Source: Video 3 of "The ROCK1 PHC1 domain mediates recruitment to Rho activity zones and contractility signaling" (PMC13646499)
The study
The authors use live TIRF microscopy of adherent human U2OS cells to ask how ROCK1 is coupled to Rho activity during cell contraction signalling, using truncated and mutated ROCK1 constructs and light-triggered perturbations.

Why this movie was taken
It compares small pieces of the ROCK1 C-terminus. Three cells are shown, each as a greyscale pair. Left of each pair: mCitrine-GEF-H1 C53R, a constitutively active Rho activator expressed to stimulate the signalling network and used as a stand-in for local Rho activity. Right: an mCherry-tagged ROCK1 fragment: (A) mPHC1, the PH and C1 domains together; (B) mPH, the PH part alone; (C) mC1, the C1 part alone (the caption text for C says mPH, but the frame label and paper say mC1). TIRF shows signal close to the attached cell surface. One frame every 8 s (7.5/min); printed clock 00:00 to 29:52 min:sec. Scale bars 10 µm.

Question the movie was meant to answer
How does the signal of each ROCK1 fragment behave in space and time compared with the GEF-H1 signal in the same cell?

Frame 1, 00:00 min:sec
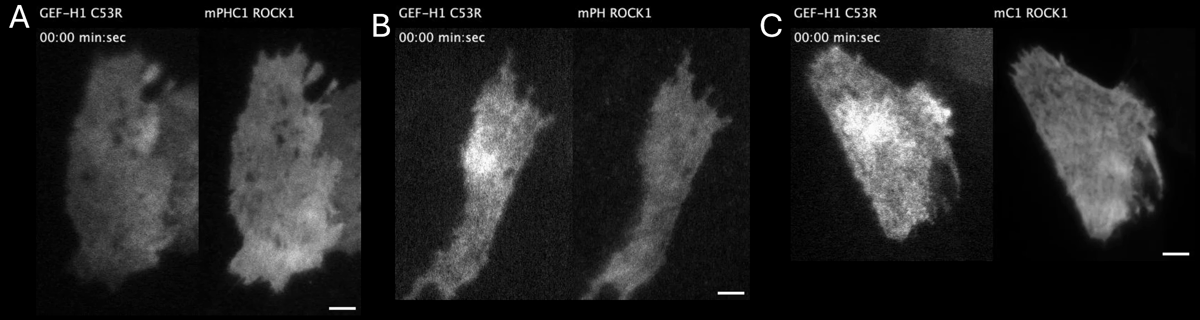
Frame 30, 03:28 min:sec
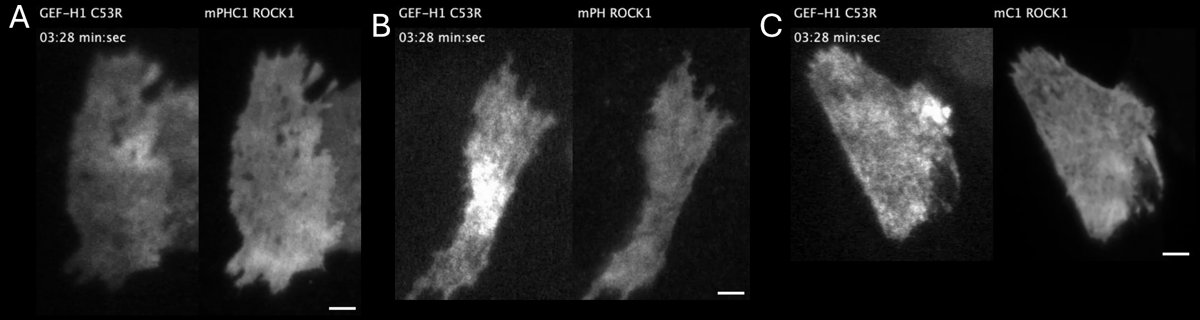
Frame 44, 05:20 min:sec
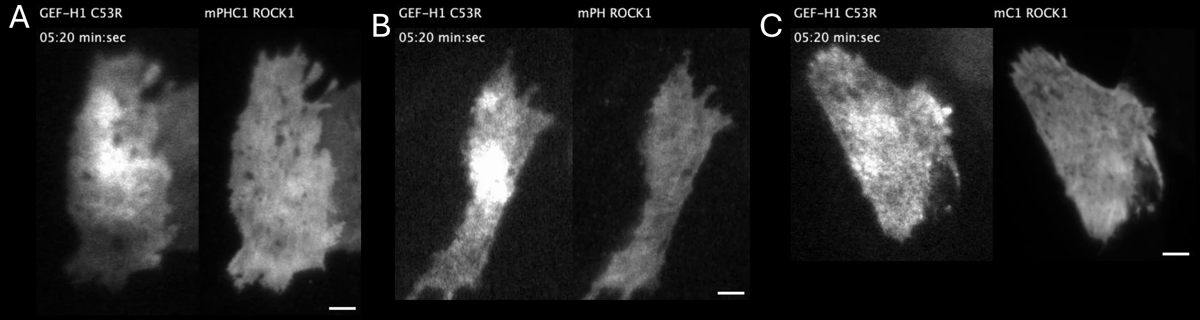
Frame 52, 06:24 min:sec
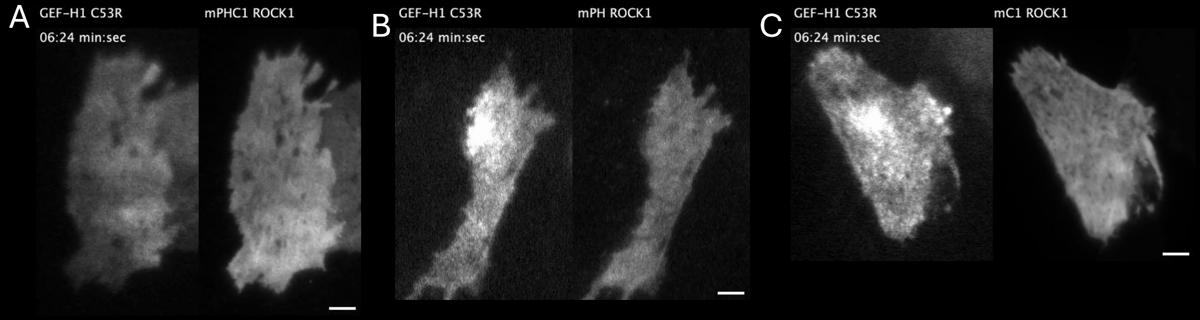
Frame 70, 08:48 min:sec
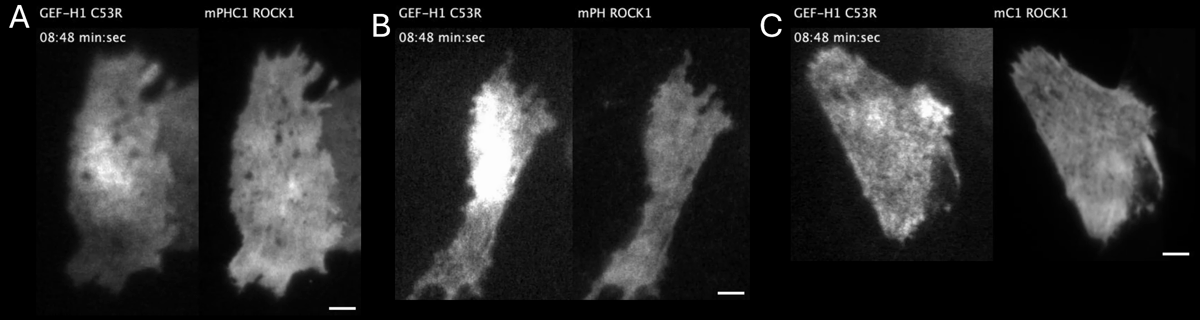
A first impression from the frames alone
The ROCK1 PH-C1 tandem follows every Rho-activator wave without the coiled-coil Rho-binding region. Seen: mPHC1 rises and falls with GEF-H1 through travelling waves (01:12-02:48), splits (09:52, 13:52), a ring (18:40) and a leftover edge strip (24:16), and shows no moving pattern in the quiet phase at 15:20-16:48. The earlier analysis gives a local correlation near 0.98 and no delay resolvable at 8 s. Known: the classical Rho-binding region lies in the coiled coil, which this piece lacks. Inference: the C-terminal tail has its own fast, reversible link to active Rho, or to something made alongside it. This would make the tail a Rho-activity reader rather than only a lipid anchor.

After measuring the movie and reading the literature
ROCK1's tail follows Rho-activator waves, as published
A small tail piece of the enzyme ROCK1 rises and falls at a cell's attached surface with nearly all waves of a Rho activator, even though it lacks the known Rho-binding region; this is real, and it is the main result of the paper the movie comes from.

Question. Does the ROCK1 C-terminal PH-C1 tandem, without the coiled coil that holds the previously known Rho-binding sites, follow waves of Rho activation?

What could not be tested. No movie blocks Rho or lipid synthesis with the isolated tail present, so the first reader's second refuting test was not run. The biochemical test of a direct link came out negative: mPHC1 was pulled down equally by active and inactive RhoA, and the authors agreed that the data do not support an autonomous RhoA-binding domain.

What is seen. In the one mPHC1 cell, 205 of 219 local GEF-H1 peaks have an mPHC1 partner within two frames, against 15% by chance. Local correlation has a median of 0.950 and is still 0.93 after the cell-wide mean is removed, so the match is in the pattern, not in a shared brightness change. The same patch, split, ring and edge strip appear in both channels. Three details need correcting: it is nearly every peak, not every one; 0.98 is the best tiles' value; and the quiet phase keeps a faint correlated pattern (r 0.58, about 3-4% amplitude). mPHC1 also has a static distribution that GEF-H1 does not explain.

Controls. The inert volume marker in Video 1 is flat (gain 0.01, against 0.38), with the caveat that its fluorophore is described inconsistently. The dimeric tail repeats the result (r 0.87). All four point-mutant cells lose most of it. Light-recruited GEF-H1 raises mPHC1 but not the quadruple mutant, and the rise decays. Against a clean story, RBD-PHC1 was weak in my measurement, and mPH, mC1 and two mutants keep small correlations at low gain.

Mechanism. PHC1-dependent recruitment to Rho-activity zones is well supported. What the tail binds is untested: a membrane-assisted Rho-family GTPase is the simplest fit, and another Rho-dependent protein or membrane state remains open.

Known or new. This is the main result of the source paper, reported with this very video, statistics, a 30-cell cross-correlation, mutants and optogenetics, and its alternatives are discussed there and in the reviews. The figures themselves could not be viewed. A later structural paper already cites the result.

Verdict. A correct reading by eye, and a rediscovery. Only an independent measurement of one cell is added.

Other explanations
1. Focus, volume or ruffling: ~1%. Against: V1B control gain 0.01 while GEF-H1 varies by 16%; correlation survives removal of the whole-cell signal. Caveat: that control is called mCherry in the Video 1 legend but delCMV-mCitrine in the Fig 1B legend, so it is an inert volume marker but perhaps not in the mCherry channel.
2. mCitrine bleed-through: ~2%. Against: mPH, mC1 and mutants carry the same fluorophores and have gain 0.02-0.08; V5A decays while GEF-H1 stays high. Caveat: expression levels and display scaling differ between panels.
3. Another Rho-dependent cortical protein or a lipid/membrane state made with Rho activity: ~28%. For: no state-specific RhoA pull-down; raised by a referee and accepted as open by the authors. Against: interface mutants lose recruitment, and the tandem lacks phosphoinositide and diacylglycerol signatures; mutant misfolding is not fully excluded.
4. Binding to GEF-H1 itself: ~7%. Against: V5A response is transient although GEF-H1 remains.
5. Dimerisation with endogenous ROCK: ~3%. No known dimerisation motif in the fragment.

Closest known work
PMC13646499 (opened; the source): same finding and same movie, with statistics, cross-correlation over 30 cells, mutants and optogenetics. What is left as new: nothing biological; only my measurement of one cell.
PMC13737125 (opened, keyword passages): 2026 structural paper citing Gierse et al. as showing RhoA 'binds directly' to the PH-C1 tandem, which is stronger than the source's own pull-down supports.
PMC4686654 (opened, keyword passages): molecular-ruler model of ROCK2; membrane localisation via C1 and PH domains with ligands 'still unknown', activity independent of RhoA. Differs: no dynamic tracking of Rho zones.
PMC5988292 (title/abstract only): PH domains of Lbc RhoGEFs bind activated RhoA; a precedent in another family.
PMC7710677 (title/abstract only): the GEF-H1/Rho contraction network.

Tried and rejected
Rejected artefacts: frozen or repeated frames (opening frames only), saturation (1.7%), whole-cell focus change (cell-mean subtraction), misregistration (2 px, corrected), chance agreement of oscillating signals (time-shift nulls), bleed-through (other fragments, mutants), inert-marker waves (V1B).
Not used: apparent lags of 4-7 s for full-length ROCK1 and dPHC1 versus -0.6 to -2 s for mPHC1; single cells, 8 s sampling, channel order unchecked.
Results against a clean story: V2B RBD-PHC1 weak (r 0.25); mPH alone is above chance (r 0.24, gain 0.08; 135/253 peaks against null 20%), consistent with the 'very weakly enriched' wording of the paper; mC1 keeps r 0.28 spatially and 0.62 whole-cell with gain 0.04, and its peak matching (28%) is above the 15% null, although the paper calls it undetectable; mutants B and C keep r 0.27 and 0.24 at gain 0.06 and 0.04. These small residues could be minor bleed-through or weak binding. Gains are from display-scaled 8-bit video and are only roughly comparable between panels.

